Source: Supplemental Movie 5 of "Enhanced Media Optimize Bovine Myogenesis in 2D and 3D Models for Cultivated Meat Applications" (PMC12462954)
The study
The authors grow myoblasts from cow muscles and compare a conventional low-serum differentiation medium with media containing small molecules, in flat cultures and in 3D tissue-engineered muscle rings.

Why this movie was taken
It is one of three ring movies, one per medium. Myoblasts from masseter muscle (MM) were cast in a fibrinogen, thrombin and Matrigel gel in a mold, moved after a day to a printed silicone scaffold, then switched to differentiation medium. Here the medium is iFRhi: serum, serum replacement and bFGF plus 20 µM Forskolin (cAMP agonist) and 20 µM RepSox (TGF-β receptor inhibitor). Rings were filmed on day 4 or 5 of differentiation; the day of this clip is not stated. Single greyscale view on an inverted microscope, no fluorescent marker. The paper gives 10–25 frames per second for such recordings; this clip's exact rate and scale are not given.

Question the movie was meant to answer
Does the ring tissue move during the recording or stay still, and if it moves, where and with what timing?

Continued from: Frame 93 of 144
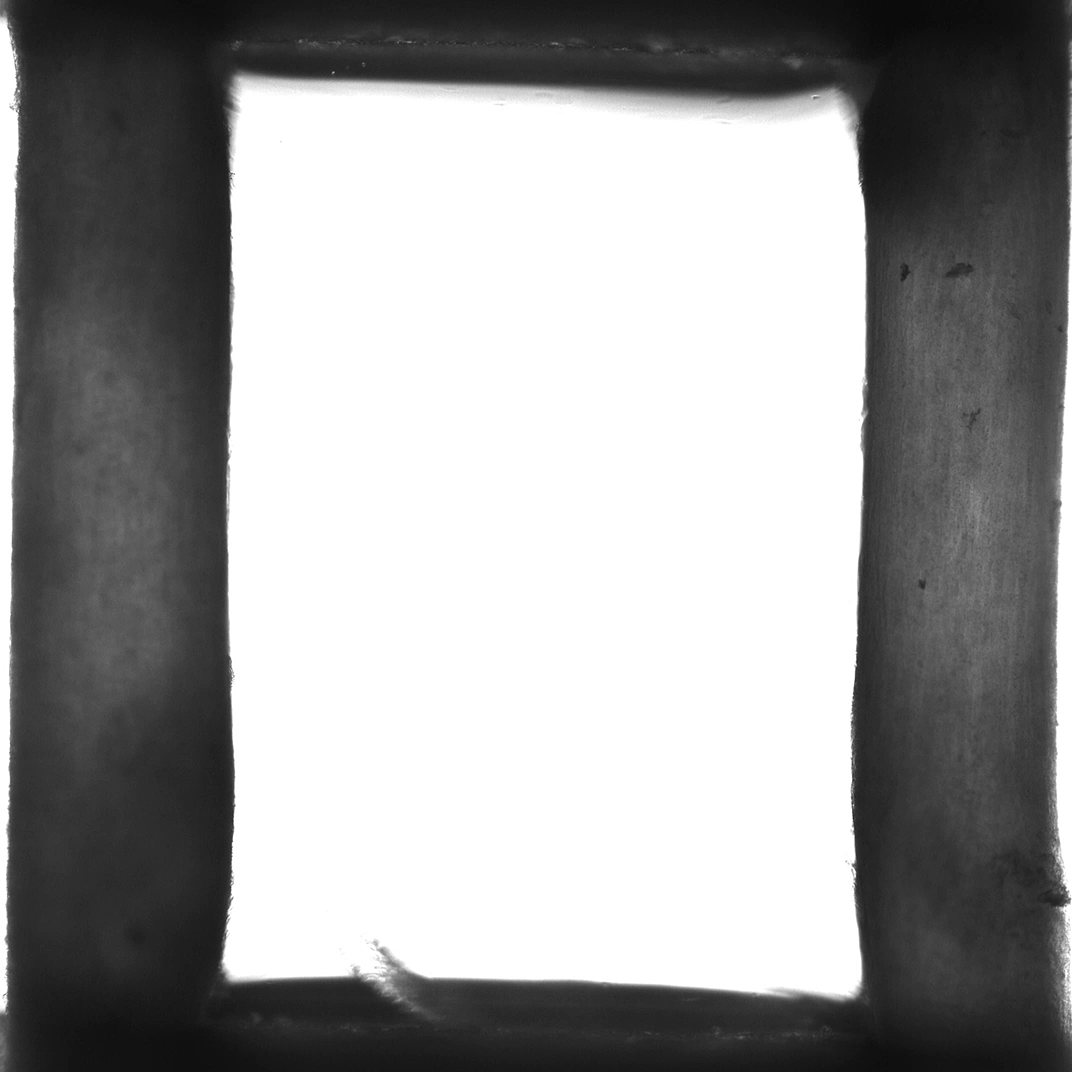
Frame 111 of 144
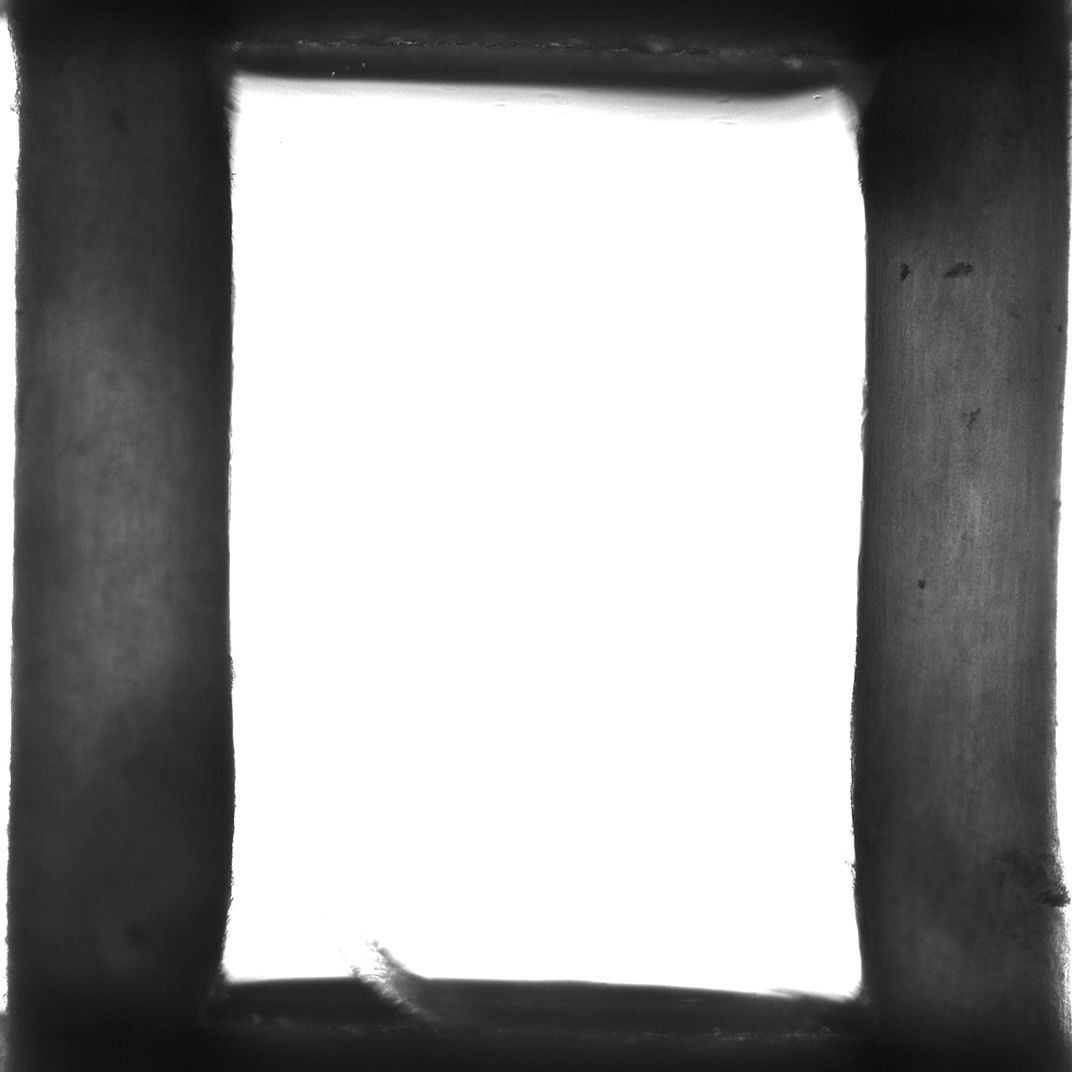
The ring goes through its longest unbroken run of twitches so far. After relaxing by frame 95 it shortens at frames 96, 99, 102, 105, 109 and again at 111, each time drawing the supports together by about 0.3% of the span. Frame 111 catches the start of the last pull, with the out-of-focus arm bowed inward by nearly 1% of its width.

Most gaps are three or four frames, about 0.12-0.4 s at the paper's rates, and the supports spread most of the way back between pulls. Before frame 111 the gap is only two frames, and the ring still holds about two-fifths of its shortening when the next pull begins. This partial overlap is what incomplete calcium reuptake would produce: closely spaced twitches begin to add up, while wider ones stay separate. The peaks do not decline through the run, so fatigue is not evident. Tension does not build into a fused contraction.

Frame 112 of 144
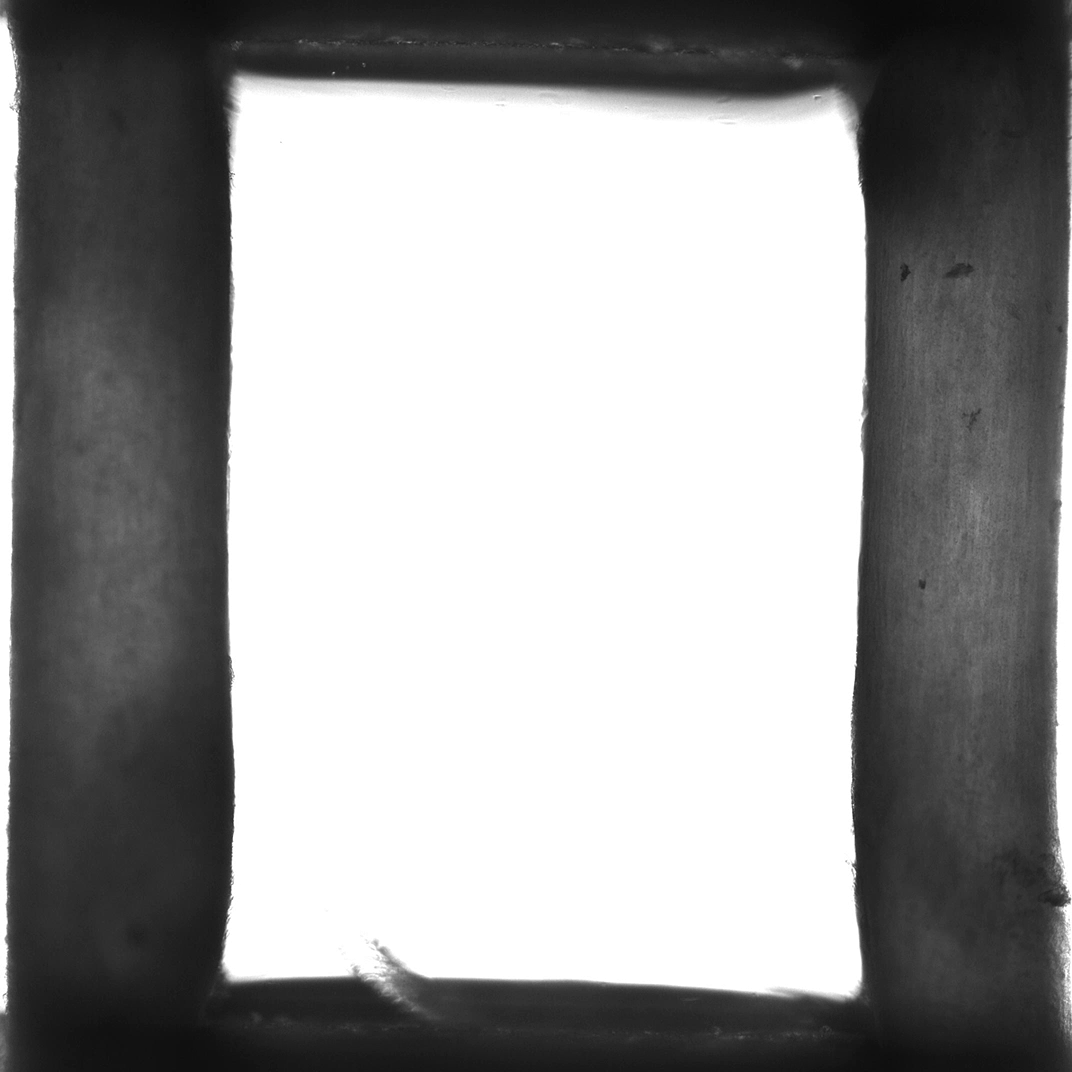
The last pull of the run reaches the far support, and the ring is shortened by almost 0.3% of the span. The out-of-focus arm springs back from its inward bow, with margins and mottling moving together by a little under 1% of its width and no clear narrowing. The near support and paired flecks have started to return, and the sharper arm bends slightly outward with its clump.

This twitch starts from partly shortened tissue yet reaches about the same overall length as its neighbours, so summation is small. Force may already be limited by the number of active myotubes, or by the stiffness of the silicone they bend. Recoil of the bow comes before the ring lengthens, as in earlier twitches.

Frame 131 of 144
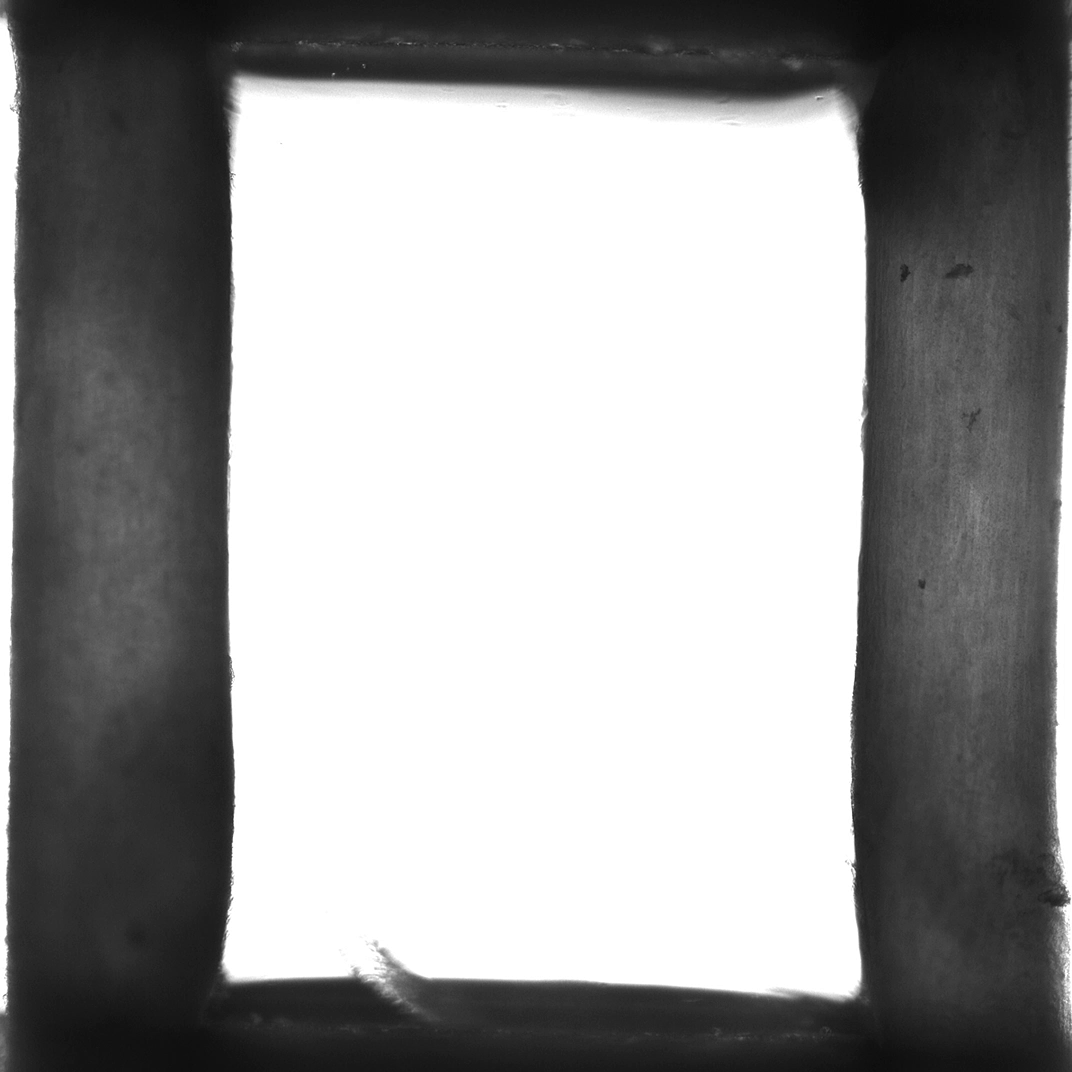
The ring relaxes, rests, and enters a new bout. The supports spread back over about three frames and the tissue then stays still until frame 126. It twitches at frame 127, again at 129, and frame 131 catches another pull with the near support and paired flecks drawn in and the out-of-focus arm bowed inward. Each twitch shortens the ring by about 0.3% of the span.

The rest resembles those before frames 22 and 52 in length and in the position the ring returns to, so bouts and pauses alternate around a stable resting tension. The first twitch is about as large as later ones, so the myotubes are probably recruited together from the start of a bout. Such alternation could reflect slow changes in membrane excitability shared by coupled myotubes. A few frames repeat here, so the length of the rest and the spacing of these twitches are approximate.

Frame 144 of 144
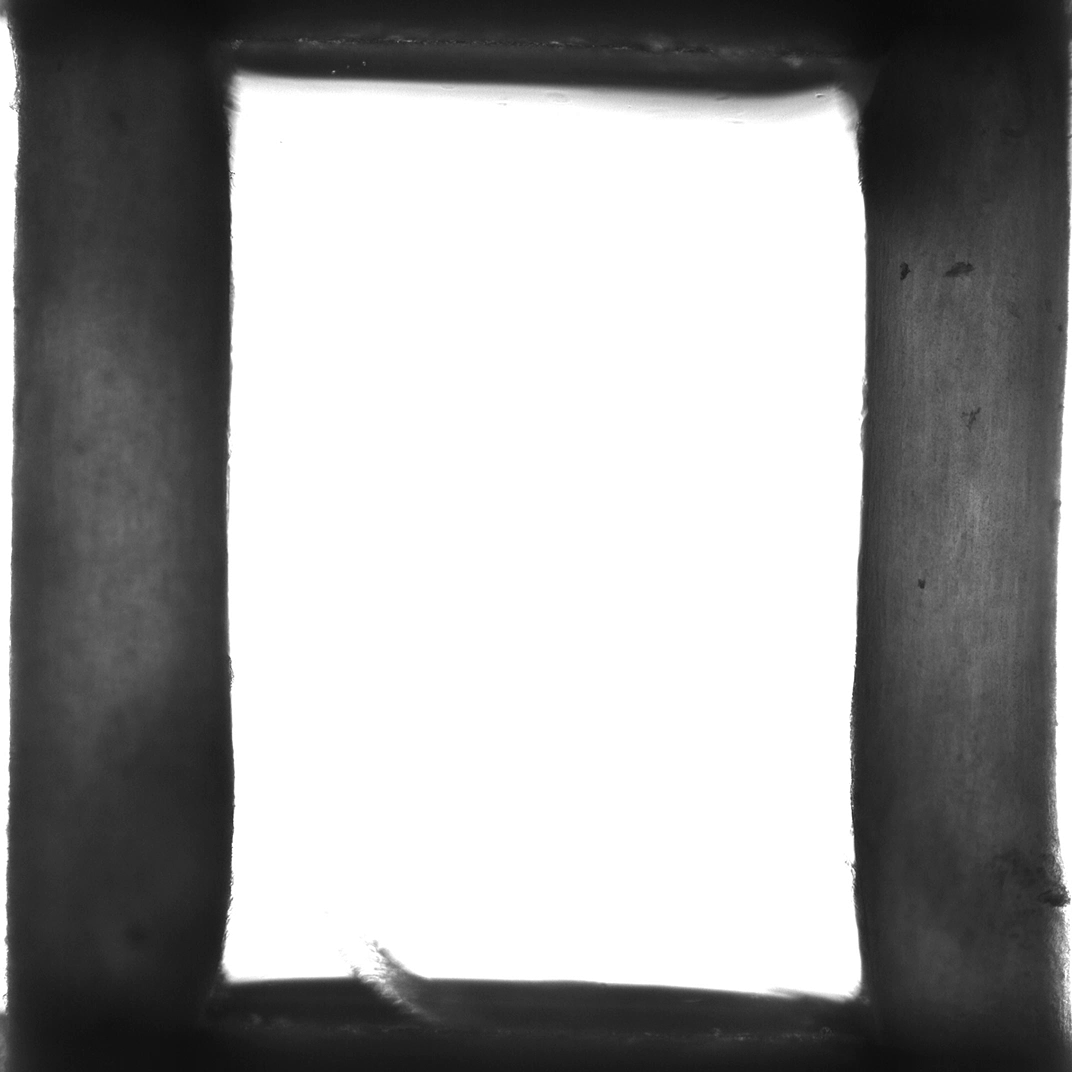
The ring twitches twice more and ends the movie relaxed. The pull seen at frame 131 fades by frame 134, full twitches follow at frames 135 and 138, and the supports then spread back, fast at first and more slowly later, until the tissue is at its resting length at frame 144. The paired flecks end farther from the far support than at frame 131 because that frame was in mid-twitch.

This resting length matches the earlier pauses to within a small fraction of one twitch. Dozens of beats have therefore left no measurable compaction or lasting tension change over these seconds, and the silicone resets the tissue each time.

Overall, the ring is contractile: both arms shorten together, in bouts, by about 0.3% of the span. The speed, the supports closing on each other, the slower relaxation and the pauses fit spontaneous myotube twitches. Calcium, membrane potential and sarcomeres are not imaged, so the steps inside the cells are inferred.

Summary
Bovine myoblasts in a ring compact their fibrin-Matrigel and pull it taut between two silicone supports. Here the tissue is also contractile. In about 31 twitches, including one already under way at frame 1, both supports are drawn toward each other and released. Most shorten the span by about 0.3%; three, at about frames 29, 34 and 38, are weaker.

Each twitch starts within about one frame and fades over two or three. At its start the out-of-focus arm often bows inward by up to about 1% of its width, then straightens while the ring is still short. Twitches come in bouts (frames 1-8, 22-39, 52-114 and 127-141) separated by still periods of about 12 frames, with shorter rests within the long bout. Between twitches the ring returns to the same resting length, so there is no net compaction. Fusion and sarcomeres cannot be resolved, and calcium is not imaged.

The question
Yes, the ring moves, and the whole ring takes part: both supports, both arms and the flecks on the sharper arm. The near support's sharper-arm side moves most. Starts are mostly two to four frames apart within a run, about 2.5-12 per second if the paper's 10-25 frames per second apply, with pauses, so activity is bursting and not a fixed rhythm. Six frames repeat the one before, which makes the timing approximate.

Supports closing on each other from a stable position, onset faster than relaxation, and pauses between strokes favour spontaneous myotube twitches over stage motion, flow or vibration. In the paper's conventional-medium ring clip, the supports do not twitch; in the iFRC clip they twitch several times more widely. One ring per medium cannot show how large the medium's effect is.

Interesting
1. Twitch size stays nearly constant while the gaps vary. This suggests that many myotubes fire together; in cultured rat myotubes, shared bursts point to electrical coupling or branching (PMC5095645). Confidence in the pattern is high, in coupling low. Calcium imaging of both arms, with and without a gap-junction blocker, would test it.

2. At frame 34 the sharper arm bows inward while the other stays still, during a weak twitch. The arms may sometimes fire separately. Confidence is moderate, from one event. Faster filming would show whether weak twitches use one arm and full twitches both.

3. The near support appears to move a frame before the far one in many twitches. Contraction may spread along the ring, but row-by-row image readout would look the same. Turning the ring end for end under the camera would decide: a tissue wave would reverse in the image, a readout delay would not.

